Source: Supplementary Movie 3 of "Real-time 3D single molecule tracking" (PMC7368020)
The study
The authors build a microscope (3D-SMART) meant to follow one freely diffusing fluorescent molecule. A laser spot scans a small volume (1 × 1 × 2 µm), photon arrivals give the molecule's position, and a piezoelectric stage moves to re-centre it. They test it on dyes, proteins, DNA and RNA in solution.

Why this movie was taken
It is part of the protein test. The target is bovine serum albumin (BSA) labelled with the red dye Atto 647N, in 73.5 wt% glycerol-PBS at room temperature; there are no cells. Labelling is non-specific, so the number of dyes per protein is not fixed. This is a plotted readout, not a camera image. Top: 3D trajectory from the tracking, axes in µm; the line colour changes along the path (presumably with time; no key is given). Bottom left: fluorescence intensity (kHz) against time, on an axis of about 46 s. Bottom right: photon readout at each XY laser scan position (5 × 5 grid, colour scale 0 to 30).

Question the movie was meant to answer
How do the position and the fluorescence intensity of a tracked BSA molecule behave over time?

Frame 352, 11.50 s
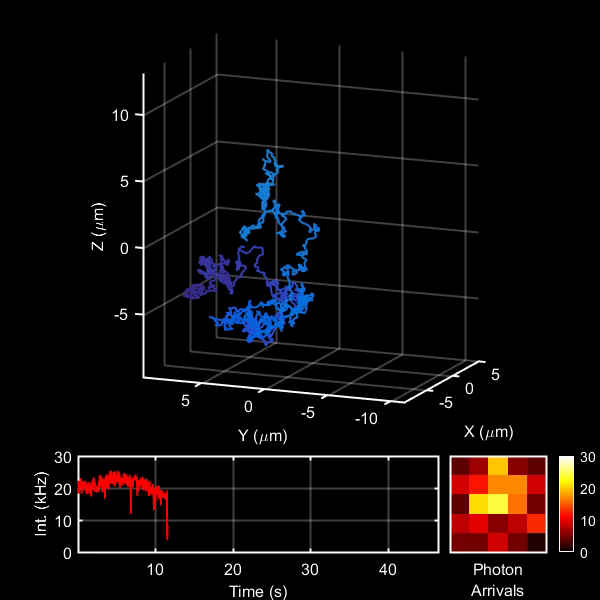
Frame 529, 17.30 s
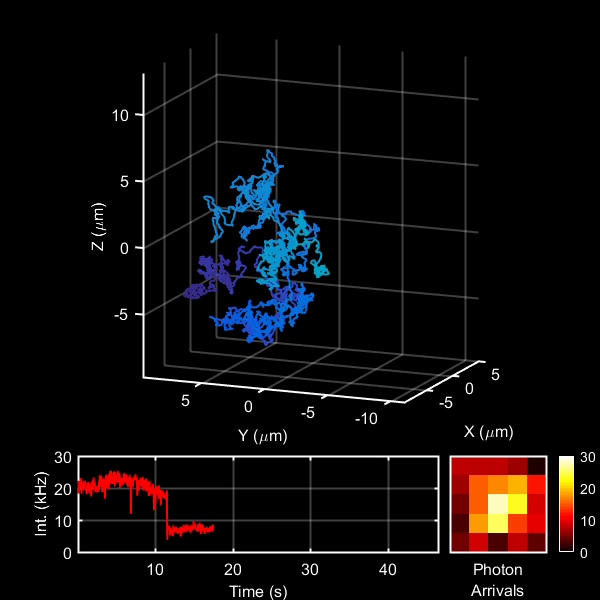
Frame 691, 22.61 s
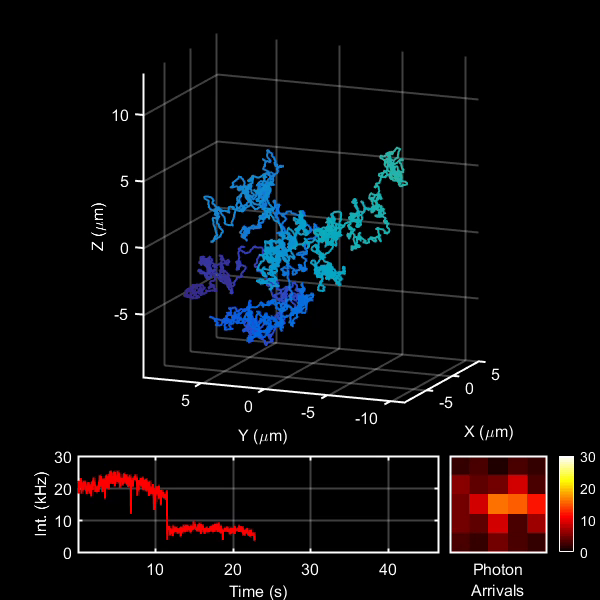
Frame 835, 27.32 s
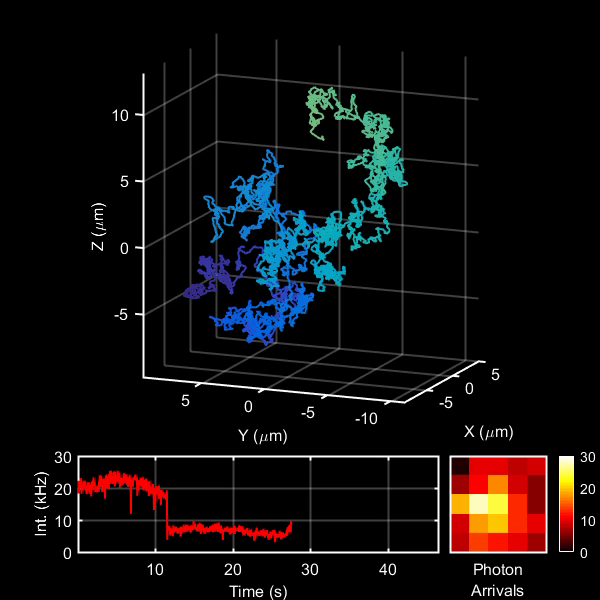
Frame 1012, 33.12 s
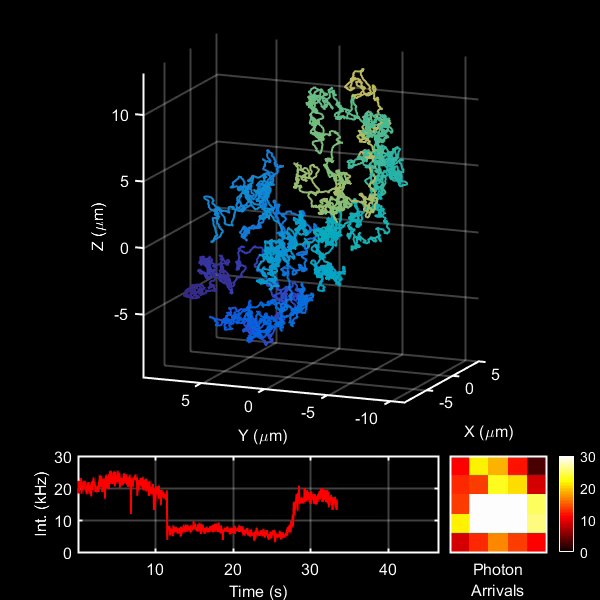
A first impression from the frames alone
More than half of the albumin's emission is lost for about 16 s and then returns. Seen: emission falls from about 18 to about 7 kHz within about 0.1 s, stays low for about 16 s, then returns to the level expected for its height. The path shows no visible break, and photon arrivals over the dim interval still favour the centre. Inference: a long-lived dark or quenched state on a protein with several dyes is the simplest reading. The study's title for the record (photo-blinking, as recorded in my notes) already covers this general event. What remains unexplained is that about 60% of the light goes almost together while the rest stays. Independent blinking of equal dyes would more readily give single-dye steps. One dark dye that also quenches a neighbour, or dyes of unequal brightness, would fit.

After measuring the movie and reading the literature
Tracked albumin dims to about a third, recovers
One drifting, dye-labelled albumin abruptly loses over 60% of its recorded glow for 16 seconds and then recovers; the authors already show this as blinking of one of two dyes, but the drop is larger than one of two equal dyes allows, while the final jump back is about a doubling after a short in-between level.

First, what cannot be tested: the movie gives no dye count, lifetime, photon-level timing or molecular identity. The cause stays inferred, from one molecule and one dim interval.

A dye-labelled albumin was followed as it diffused. At 11.5 s its light falls abruptly and stays low for 16 s, then returns. The trace reads 17.7 kHz before and 6.8 kHz after the drop, a ratio of 2.59 +/- 0.08. The path shows no jump at either switch. So the dimming is confirmed.

The return is more structured than the first reader said. The dim level climbs from about 5.4 to 8.4 kHz over roughly 0.8 s, then doubles within 0.1 s. That jump is 1.92 +/- 0.14. Hence only one of two switches exceeds a doubling. The pre-rise is well outside other fluctuations (0.265 against at most 0.099 log units) and height does not explain it.

The paper presents this movie as photo-blinking: one of two dyes goes off and on, and the intensity doubles. The event is therefore already shown. Two equal, independent dyes cannot give the drop in the trace, because background only raises the ratio. Clip-free corner cells, with fewer photons, give 2.29 +/- 0.23 and do not settle it; the ring gives 2.26 +/- 0.11. The return jump agrees with the authors. Their still figure of another albumin is also near doubling by eye.

The best reading is dyes switching on one albumin with two or more dyes, about 78%. Brightness after recovery equals that before, corrected for position, at 1.01 (0.98-1.04), or 1.04 (0.99-1.11) with background removed. Whether the extra loss came from two dyes together, a dark dye quenching its neighbour, or unequal dyes is not resolved.

The main rival, about 17%, is a second bright molecule captured at 27.6 s. Several measurements lean its way: the first bright map is off-centre at the 99th percentile, the following maps average at the 95th, and motion is raised in that window. Against it are the matched brightness and the lack of a clear one-sided excess beforehand.

Collective off-states and several intensity levels are already described for dyes under 10 nm apart (PMC9349044, four Cy5 on origami). What remains is one instance on a freely diffusing protein, with a modest caution: in this record the drop is not a clean doubling, so it is a weak calibration of one-dye brightness.

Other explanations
1. Equal pair, one blinks (authors). For: return jump 1.92 +/- 0.14 raw; corner cells at the drop 2.29 +/- 0.23 do not exclude 2. Against: trace drop 2.59 +/- 0.08, ring 2.26 +/- 0.11, and the pre-rise. About 9%, included in the 78%.
2. Two unequal independent dyes. For: gives any ratio without coupling. Against: needs an extra event for the pre-rise. About 27%, included.
3. A second bright molecule arrives at 27.6 s and is taken over. For: pre-rise; first bright map (844) off-centre at the 99th percentile and poorly fitted at the 99th; frames 844-868 mean offset at the 95th percentile; raised motion in the rise window (3138 px2/s), 2.2 s displacement at the 93rd percentile; rough encounter estimate at 2-5 pM of one per 6-14 s (inference; sparse spikes in Figs 2b, 3b suggest fewer). Against: matched brightness; mean pre-rise map without clear one-sided excess, though a Z approach would show none; the drop needs its own cause. Not excluded: about 17%.
4. Tracking offset or height. For: brightness follows height. Against: regression keeps the change; dim maps centred; pre-rise excess ends once bright. About 4%.
5. Clipping or splice: map clips, trace does not; no break. About 1%.

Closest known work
PMC7368020 (source, opened): same event, explained as one of two dyes blinking. Left over: drop of 2.6x in the trace and staged return, in 1 molecule.
PMC9349044 (opened), nearest for the mechanism: states that dyes under 10 nm apart show 'collective off-states and different intensity levels' through energy transfer; four Cy5 on origami, with lifetime quenching at 3 nm. Differs: Cy5, immobilised, lifetime measured.
PMC13197066 (opened): model of transfer from excited Cy5 to long-lived OFF state.
PMC11427787 (opened): transfer-to-trap quenching, ensemble in lipid bilayers.
PMC9531946 (abstract only): proximity-assisted reactivation.
What is left as new: only this instance on one freely diffusing Atto 647N-BSA, mechanism untested.

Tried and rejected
A smooth 1 s return: per-frame maps show a pre-rise, then a jump within 0.1 s. Height as cause of the pre-rise: not supported. My earlier statement that a doubling fails throughout: withdrawn, because the return jump is 1.92 +/- 0.14. Diffusion as an identity test: uninformative, another BSA would look alike. Map centring to exclude a newcomer: came out mildly against exclusion. Searches found no report on Atto 647N-BSA beyond the source.

